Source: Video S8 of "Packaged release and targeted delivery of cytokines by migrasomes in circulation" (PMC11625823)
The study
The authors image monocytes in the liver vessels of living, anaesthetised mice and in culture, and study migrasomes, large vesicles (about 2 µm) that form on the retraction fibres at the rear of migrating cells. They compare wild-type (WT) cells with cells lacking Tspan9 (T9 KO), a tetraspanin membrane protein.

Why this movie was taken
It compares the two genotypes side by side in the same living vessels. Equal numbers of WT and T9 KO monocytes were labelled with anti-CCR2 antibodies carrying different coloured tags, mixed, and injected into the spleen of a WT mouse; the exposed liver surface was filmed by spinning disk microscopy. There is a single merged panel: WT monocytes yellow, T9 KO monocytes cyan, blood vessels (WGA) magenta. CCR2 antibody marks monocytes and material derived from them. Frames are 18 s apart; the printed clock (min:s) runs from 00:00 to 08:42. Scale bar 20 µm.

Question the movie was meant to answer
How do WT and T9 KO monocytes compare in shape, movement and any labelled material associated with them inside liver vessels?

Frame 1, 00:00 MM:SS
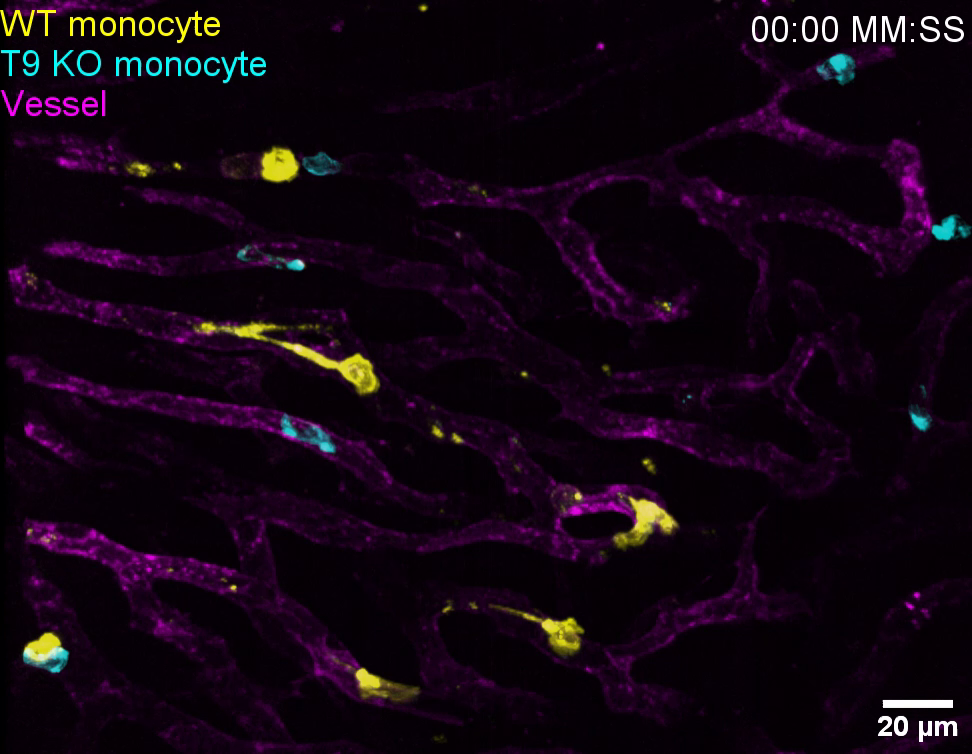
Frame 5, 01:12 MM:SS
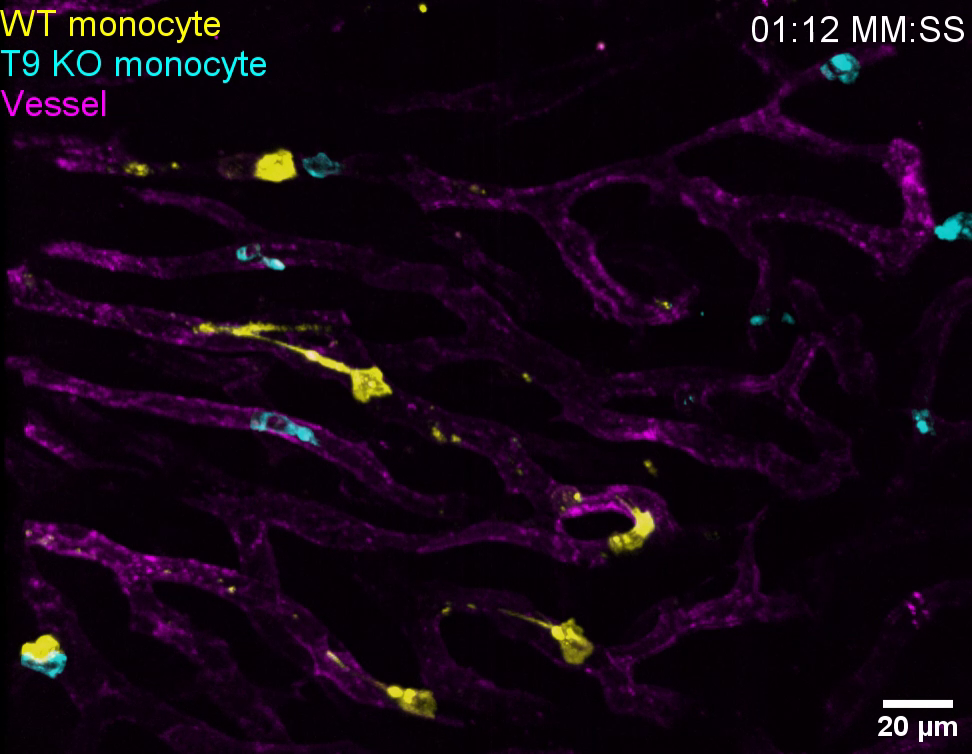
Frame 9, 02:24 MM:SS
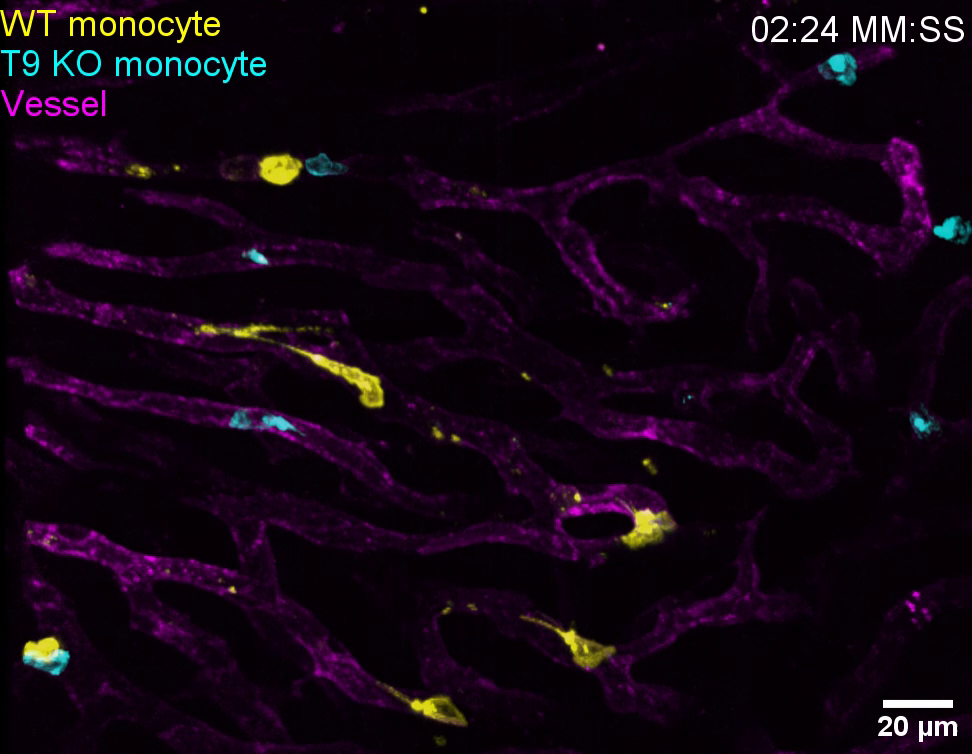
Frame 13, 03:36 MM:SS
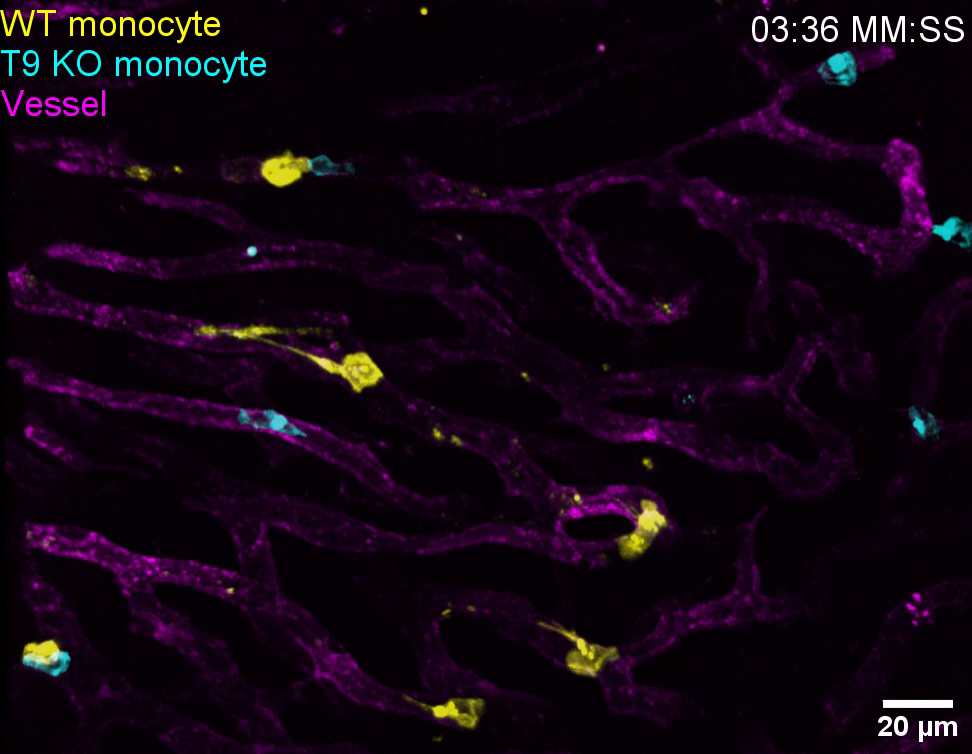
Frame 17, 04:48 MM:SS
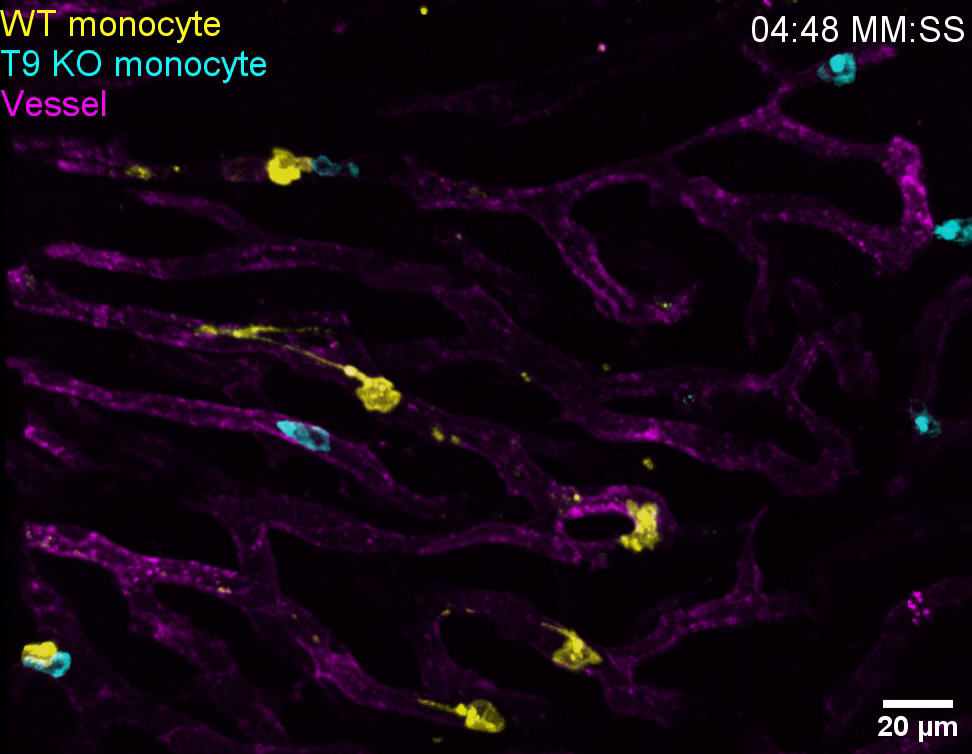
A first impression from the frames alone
One arm of the fork is a row of closely spaced CCR2-positive dots, with no visible cell body attached, that persists all movie. The notes treat the fork as one anchor. In the frames, one arm leads into the taut strand to the cell, while the other is a faint dotted row that holds its place and does not lengthen as the body advances. The loaded strand itself looks faint and beaded late (about frames 28-30). Inference: the dotted arm may be an older retraction fibre that pearled into a string of small adherent vesicles, with the live strand starting the same process under tension. If so, tension-driven beading along a fibre, rather than only swelling at tips, could be a source of the small WT puncta. Uneven labelling, partial focus or pixel sampling could also make a line look dotted.

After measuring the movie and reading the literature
Dotted trail left behind by a crawling monocyte
In a mouse liver vessel, a row of small fixed spots continues from the anchored tail of one crawling monocyte and stays in place for nearly nine minutes, much like the broken-tail spots this paper already shows in another movie; that pulling turned the tail into beads was not seen to happen.

What cannot be tested comes first: the dotted arm was already there in frame 1, no tension was measured, no membrane dye was used, and the live strand was not filmed through rupture. The claim that tension beads the fibre is therefore open.

The structure itself is real. A wild-type monocyte in a liver sinusoid is tied to the vessel by a bright anchor. One strand leads to the cell; a second, fainter arm runs along the vessel wall and ends without a cell. Four recurrent peaks lie over about 15 µm, 1.8-3.4 µm apart. They hold their place along the row to within 0.16 µm, follow slow tissue drift in y, and keep a contrast of about 0.5 from first frame to last. The arm did not lengthen or bead further, and faded mainly with general bleaching. This is one arm, on 1 of 6 WT cells viewed; two other WT cells have separate fixed spots in line with the tail or cell, and 0 of 8 KO cells viewed have a dotted row, but none had a long strand to compare.

The likeliest meaning is ordinary for this paper. In Video S1 a monocyte's tail retracts and leaves a stationary row of CCR2 spots, arrowed in Figure 1a as detached from retraction fibres. The present arm is printed in Figure 3b without comment. I infer an earlier retraction fibre, already fragmented or bearing small migrasomes. A departed neighbour or fixed antibody patches are not excluded.

Evidence on beading of the live strand is mixed. It doubles from 23 to 46 µm and dims. Its unevenness exceeds a noise null and rises from about 0.3 to 0.46 and 0.55 in the last two frames; smooth-path sampling agrees. Against beading: it was uneven from frame 16, its pattern often stays with the tissue rather than the stretching strand, and two end frames are no trend. Its total label keeps a constant ratio to the anchor only without background subtraction; with it, the ratio falls about a fifth, so I do not claim pure stretching.

The mechanism is known elsewhere. Broken retraction fibres pearl into beads on a string, reported in mouse neutrophils in vivo (review); swellings form along fibres and sudden tension pearls tubes; bulges favour junctions.

Verdict: a real structure, of a kind the authors already show; its mechanism is undecided. Membrane-dye filming through strand rupture would settle it.

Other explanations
1. Tension pearled the arm and is starting to bead the live strand (first reader): about 15%. For: the one strand doubles in length and thins; unevenness exceeds a noise null and rises in frames 29-30. Against: the arm never changes contrast; the strand was already uneven at frame 16; its pattern mostly correlates better in fixed tissue positions than in stretched ones (0.82 vs 0.42, frames 25-26; but similar in frames 16-17 and 29-30); two end frames are no trend; strand rupture is not filmed.
2. Patchy antibody or focus on a smooth fibre: about 15%. For: antibody only, compressed merge. Against: pattern stable over 30 frames (r 0.83), valley near x = 322 about 10-15% of neighbouring peaks in frame 1. Not excluded, since patches could be fixed.
3. Pixel or codec grid: under 5%. For: an 8 px interval. Against: irregular spacing and drift following in y.
4. Spots from another, departed WT monocyte, in line with this anchor by chance: about 15%. No test possible here.
5. Beaded apoptotic protrusion: under 3%; the attached cell crawls intact.
(Likelihoods overlap: 1 is a mechanism, the others concern identity.)

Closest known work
PMC11625823 (source; opened, passages): nearest for the observation; same cells, organ and label, rows of CCR2 spots from retraction fibres (Fig. 1a/Video S1). Differs: spots seen forming; beading of a line not discussed.
PMC7617726 (review; opened, passages): nearest for the mechanism; broken retraction fibres pearl into beads on a string (retractosomes, 50-250 nm), seen in mouse neutrophils in vivo; a tension jump can induce tube pearling. Differs: other cell, sizes this movie cannot resolve. Primary paper not found.
PMC9950420 (opened, passages): puncta and swellings along fibres in culture; abrupt tension causes swellings along membrane tubes. Differs: in vitro.
PMC11900186 (opened, passages): over 80% of bulges at fibre junctions after hypotonic shock, L929 cells.
PMC7806483 (opened, passages): neutrophil trails from detached uropods.
PMC4490561 (opened, passages): beads-on-a-string in apoptotic monocytes.
PMC10431918 (opened, passages): elongated neutrophil uropods; no dotted trail in what I read.
Left as new: only this single persistent arm and the late unevenness of one strand; no new principle.

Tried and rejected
Grid origin: rejected in y; weak test in x. Progressive beading of the arm: rejected, contrast flat. Selective loss of the arm: mostly shared bleaching. Tracking fault behind late strand unevenness: rejected, smooth-path sampling agrees. Noise alone: rejected by an approximate null (temporal noise from the arm, assumed smoothing). Stretch with exactly constant label: withdrawn, it depends on background handling; some anchor pixels may also be saturated. Genotype difference in fibres: not testable, 0 of 8 KO cells viewed had a long strand. First crops missed the target (most of 14) and were redone.

